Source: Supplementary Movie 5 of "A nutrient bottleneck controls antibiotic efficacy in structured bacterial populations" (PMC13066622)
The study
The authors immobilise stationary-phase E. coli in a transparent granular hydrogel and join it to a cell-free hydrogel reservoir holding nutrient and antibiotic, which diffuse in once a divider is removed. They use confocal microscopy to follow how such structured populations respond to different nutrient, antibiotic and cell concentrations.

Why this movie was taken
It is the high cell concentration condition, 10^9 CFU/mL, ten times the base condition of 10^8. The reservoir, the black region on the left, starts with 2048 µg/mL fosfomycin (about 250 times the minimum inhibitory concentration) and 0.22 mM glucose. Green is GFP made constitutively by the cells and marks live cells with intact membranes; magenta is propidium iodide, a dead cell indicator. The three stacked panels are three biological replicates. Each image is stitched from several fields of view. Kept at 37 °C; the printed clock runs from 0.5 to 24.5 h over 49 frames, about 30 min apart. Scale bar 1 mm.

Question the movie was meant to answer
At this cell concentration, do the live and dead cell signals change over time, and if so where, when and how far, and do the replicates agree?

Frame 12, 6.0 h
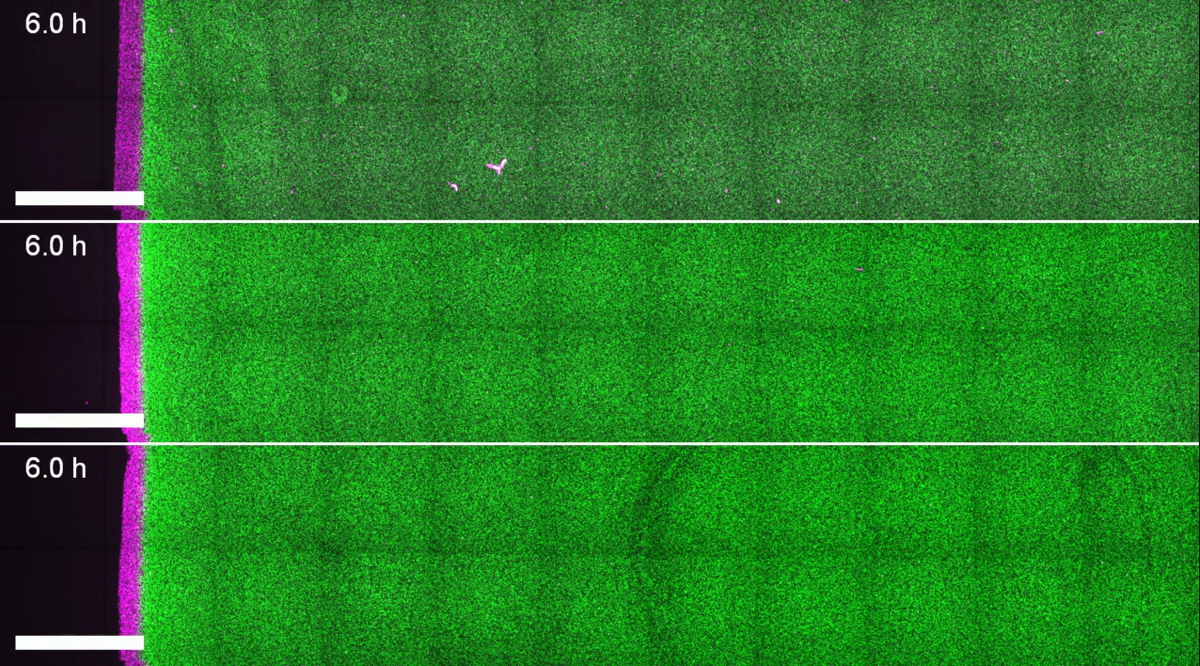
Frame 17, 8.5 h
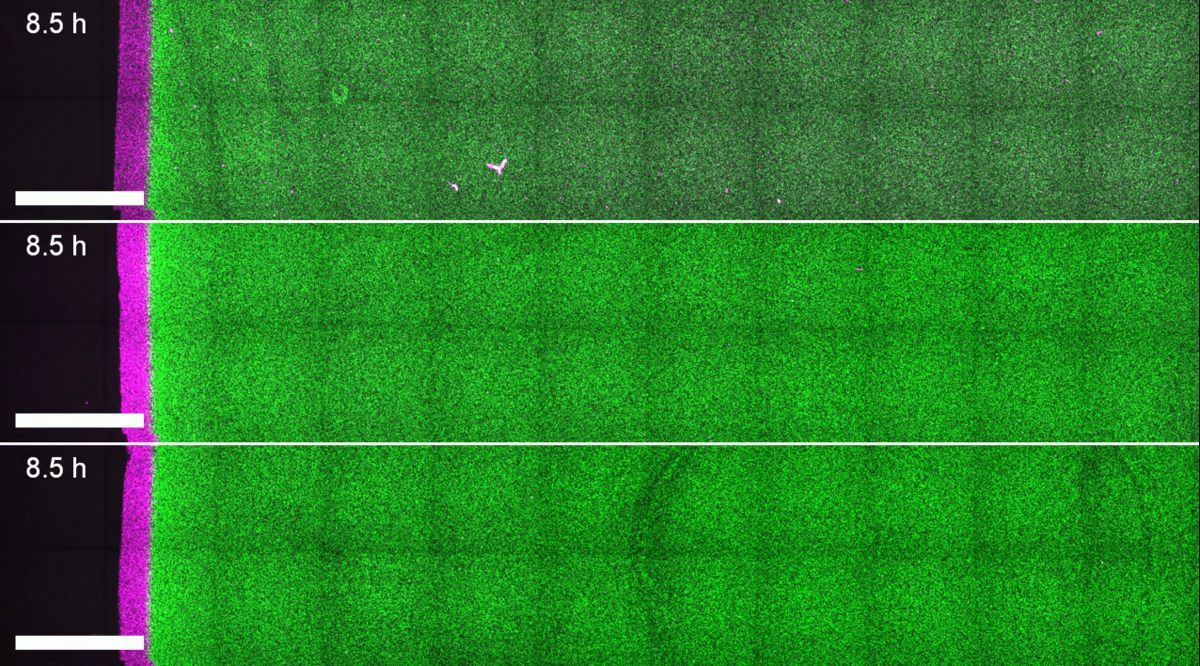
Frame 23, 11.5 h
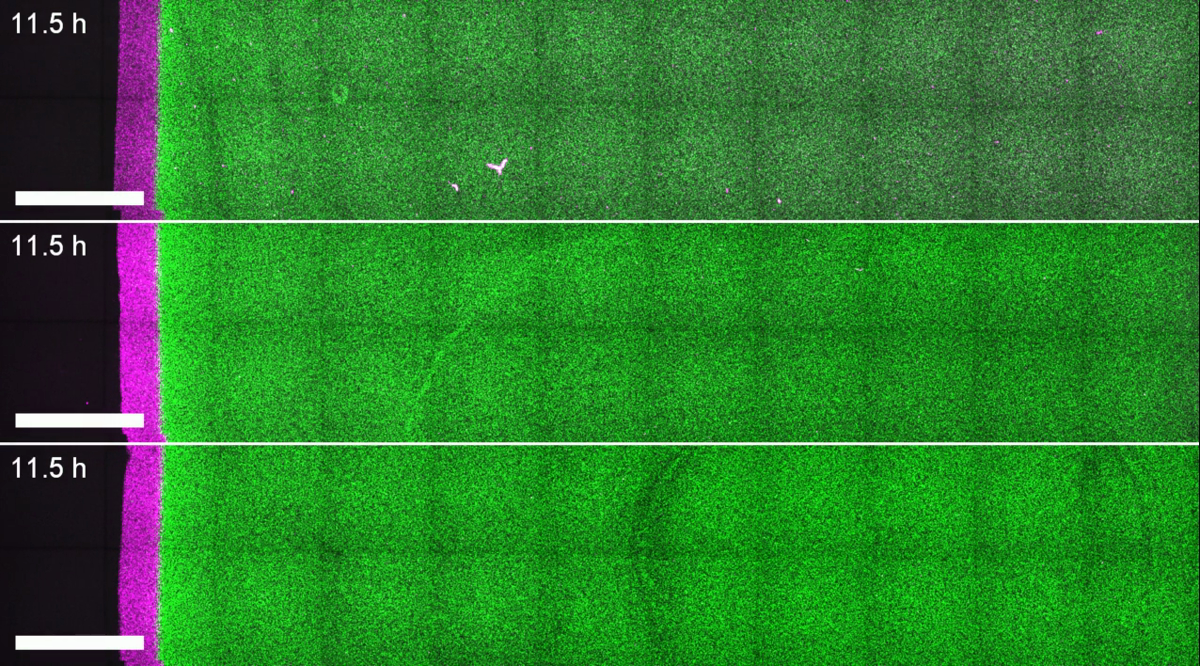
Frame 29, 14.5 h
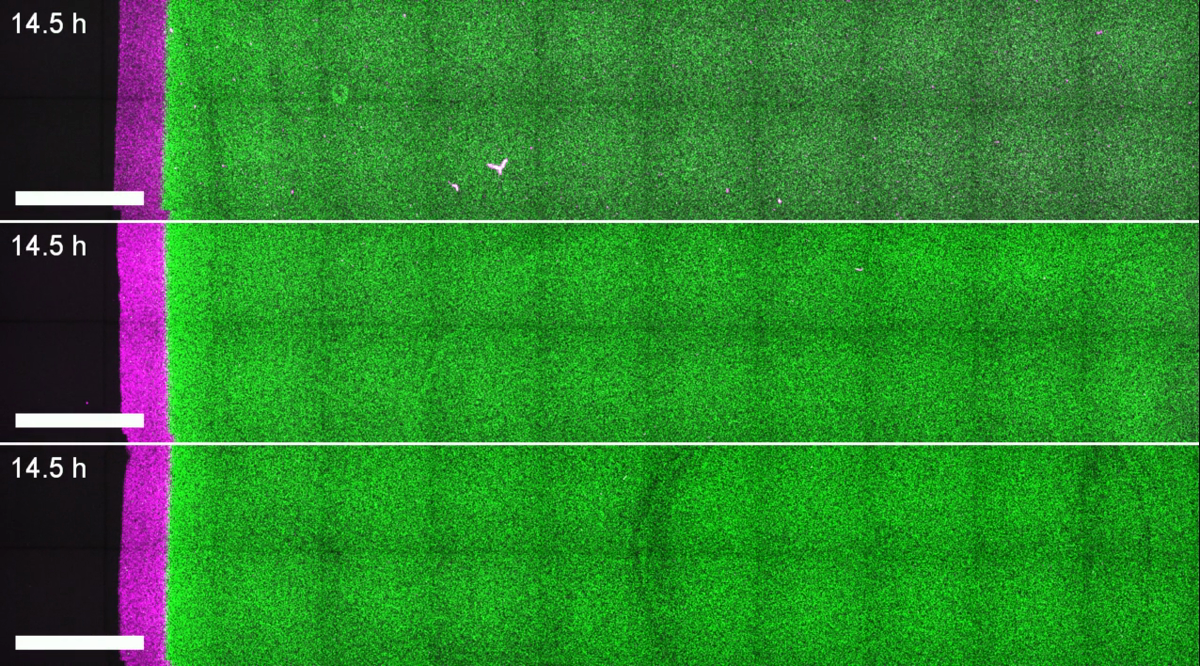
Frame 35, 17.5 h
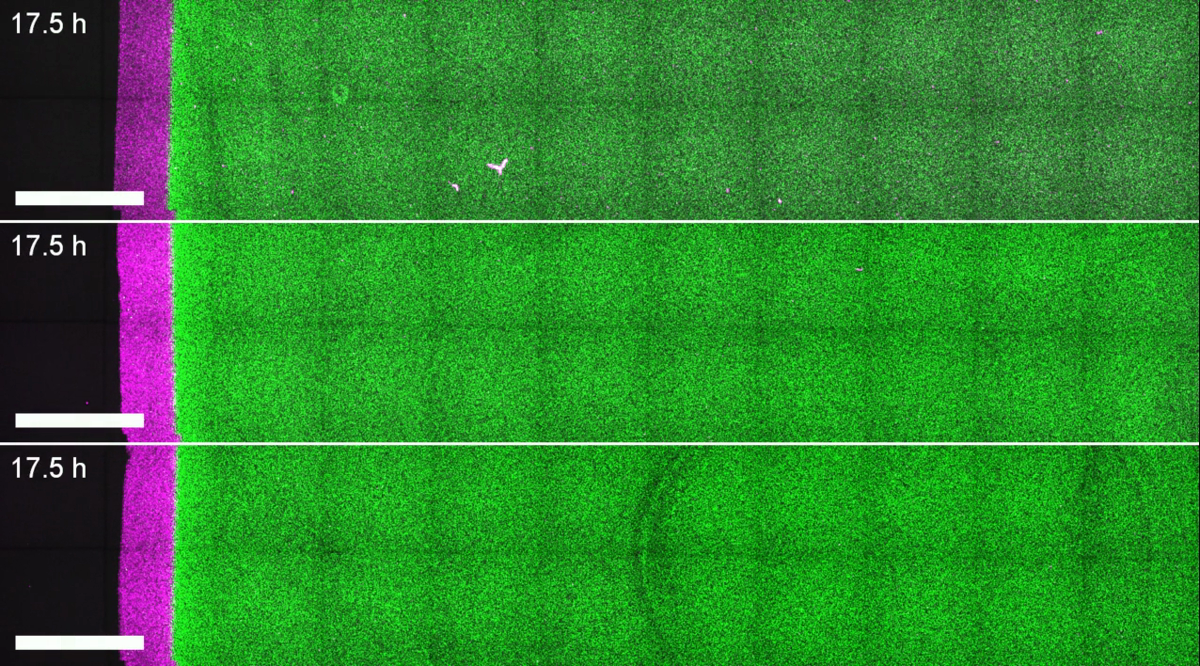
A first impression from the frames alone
The number of cells killed per unit area may be set by a glucose budget, not by cell density. Seen: the band reaches about 0.5 mm in all three replicates. Inference: at a nominal 10^9 cells/mL that is about 5x10^7 dead cells per cm2 of interface. The paper's 10^8 movie with the same drug and glucose kills to about 4.3 to 5.8 mm (from my summary), which is about 4 to 6x10^7 per cm2, nearly the same count. Assuming a textbook small-molecule diffusion coefficient and a deep reservoir, glucose delivery in a day is a few fmol per killed cell, roughly enough to build about one cell's biomass. The depths given in my notes also follow about 0.11 mm times the square root of (time minus 2.5 h). Diffusion across 0.5 mm takes only minutes, so depletion of glucose on the reservoir side, not the path through dead cells, probably sets the slowing.

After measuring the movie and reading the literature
Ten times more bacteria, same number killed
In gels fed the same small dose of sugar, an antibiotic killed about the same estimated total of E. coli in a day at two packing densities ten-fold apart, as expected if sugar supply limits the killing, although the sugar cost per death was not strictly constant.

Starved E. coli in gel die from the surface inward when glucose and fosfomycin diffuse in. The first reader proposed that a glucose budget, not packing density, sets how many die.

What counts against it comes first. Ten-fold more glucose does not kill ten times more: depth rises 3.1-fold at 10^8 and about 4-fold at 10^9, the latter also with less drug. A sharp-front calculation gives unequal bills, 3.2 fmol glucose per cell at 10^9 against 2.4 at 10^8, p 0.0015. Only two densities exist at 0.22 mM, and neither glucose nor true density per run was available to measure.

The observation itself holds. In 3 of 3 dense replicates the dead band reaches 0.48-0.50 mm at 24.5 h and follows a square root of time after 2.5-3.6 h, with residuals below one pixel. At one tenth the density, 6 of 6 replicates reach 4.3-5.8 mm, whether fosfomycin is 2048 or 256 ug/mL. Times nominal density, that is 4.8-5.0 and 4.2-5.8 x10^7 dead per cm2, ratio 1.04 (95% 0.95-1.14). Early the ratio is only 0.81. Without glucose no band forms in 3 of 3.

Glucose supply is therefore the likely limit, and an approximate cost per death is reasonable. The authors' equations already contain one, since eating and dying share a nutrient factor (inference). Their published uptake rate makes fronts about half as deep as seen; halving it matches 4 of 5 conditions late within about 15%, but misses early times and overpredicts the dense, ten-fold glucose movie (4.30 mm against 1.75). Low drug is a weak excuse there, because Fig. 5A shows a front near 8 mm by 8 h at 10^8 with that same drug and glucose. Oxygen is a candidate, untested. The reader is right that depletion on the reservoir side gives the slowing, in simulation, but a longer reservoir would change the first day by only 6%.

The paper plots these fronts in Fig. 2C and SI Fig. S7D, folds the same ingredients into its slowdown parameter and shows in liquid that glucose needed for killing scales with cell number (S12B). I did not find there the equal count per area, a cost per death in the gel, or a square-root fit. Part of the closeness to 1:1 is probably luck, as the sparse case sits near the regime crossover. What remains is a modest quantitative addition to a known result.

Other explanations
1. Fosfomycin sets the depth. Against: 256 and 2048 ug/mL give 4.79 and 4.76 mm at 10^8; no glucose, no front, 3 of 3. Under 3% at 10^8; dose was not varied at 10^9 and 0.22 mM.
2. Coincidence of regimes: the 10^8 case is near the authors' crossover (S about 1.4, my arithmetic), the 10^9 case deep in consumption (S about 14). For: sharp-front bills differ 1.36-fold, the early ratio is 0.81, the fitted model gives 1.2:1. Against: one halved kappa gives late depths within about 15%. About 50% that the closeness to 1:1 owes something to this.
3. Raw budget proportional to initial glucose. Rejected (3.1- and about 4-fold). At 10^8 sub-linearity is expected: the sharp front gives lambda 1.01 against 0.338, 3.0-fold.
4. Oxygen or another limit at high density. The paper lists oxygen as unexplored. Only Movie 9 hints: 1.75 mm at 24 h against 4.30 (halved kappa) and 2.58 (published), with a slow start then acceleration after 8-10 h. Low drug alone is a weaker account: in Fig. 5A 10^8 cells with the same 64 ug/mL and 2.2 mM have a front near 8 mm at 8 h (read by eye, one replicate), like 2048 ug/mL (7.75 mm). Regrowing resistant cells and a 10^9-specific drug effect are not excluded.
5. Threshold artefact. Two definitions differ by about 0.02 mm in main and 0.1-0.2 mm in Movies 2-3. The authors' PI threshold is fixed only within one density, yet their curves match. Under 5%.
6. True densities not 10:1. Set by OD and reportedly checked by plating; no per-run values found. An error of 20-30% would exceed the 4% agreement and could produce or remove the 1.36-fold bill difference.

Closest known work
Nearest: PMC13066622 (source, opened): same experiment, density slows the front, glucose is the bottleneck, glucose need proportional to cell number in liquid (S12B), S collapse. Left as new: the late killed count per area in the gel agrees within 4% across a ten-fold density change, the inferred bill of 2.4-3.2 fmol per death, and its failure in Movie 9.
PMC12919227 (opened by keyword): theory of sqrt(t) fronts of nonmotile cells consuming a diffusible nutrient. Same time law and cause; differs: growth, no antibiotic, no killed count.
PMC12578643 (abstract opening only): stationary-phase E. coli is killed by polymyxin B only with a carbon source; no count per glucose, no front.
PMC7831100 (abstract opening only): inoculum effect as drug-dependent bistability; not nutrient per cell.
PMC6591645 (abstract opening only): killing of nonreplicating cells; background.
Earlier death-front predictions cited by the source (refs 24, 49) were not found or opened. Searches: checks.

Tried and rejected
Linear scaling with glucose: rejected. One exact bill by sharp-front calculation: rejected, 1.36-fold difference, p 0.0015, the same when fitted from 8 h (1.33-fold, p 0.003). Published kappa as exact account: undershoots about two-fold. Kappa 4x10^-10: overshoots (0.80, 5.68 mm). One kappa for all five conditions: fails for Movie 9, and early times are poor. Finite reservoir as cause of first-day slowing: 6% when doubled, same grid (a check mixed grids). Low drug as sole cause of Movie 9's shortfall: weakened by Fig. 5A. Front finder on Movie 4 after about 8.5 h is unusable (front leaves the field, magenta fades); 4-8 h used. Movie 9 replicate 1 differs (1.07 against 2.1 mm, grey-green band); both averages given. Movies 6-8 not opened (6 is the simulation).

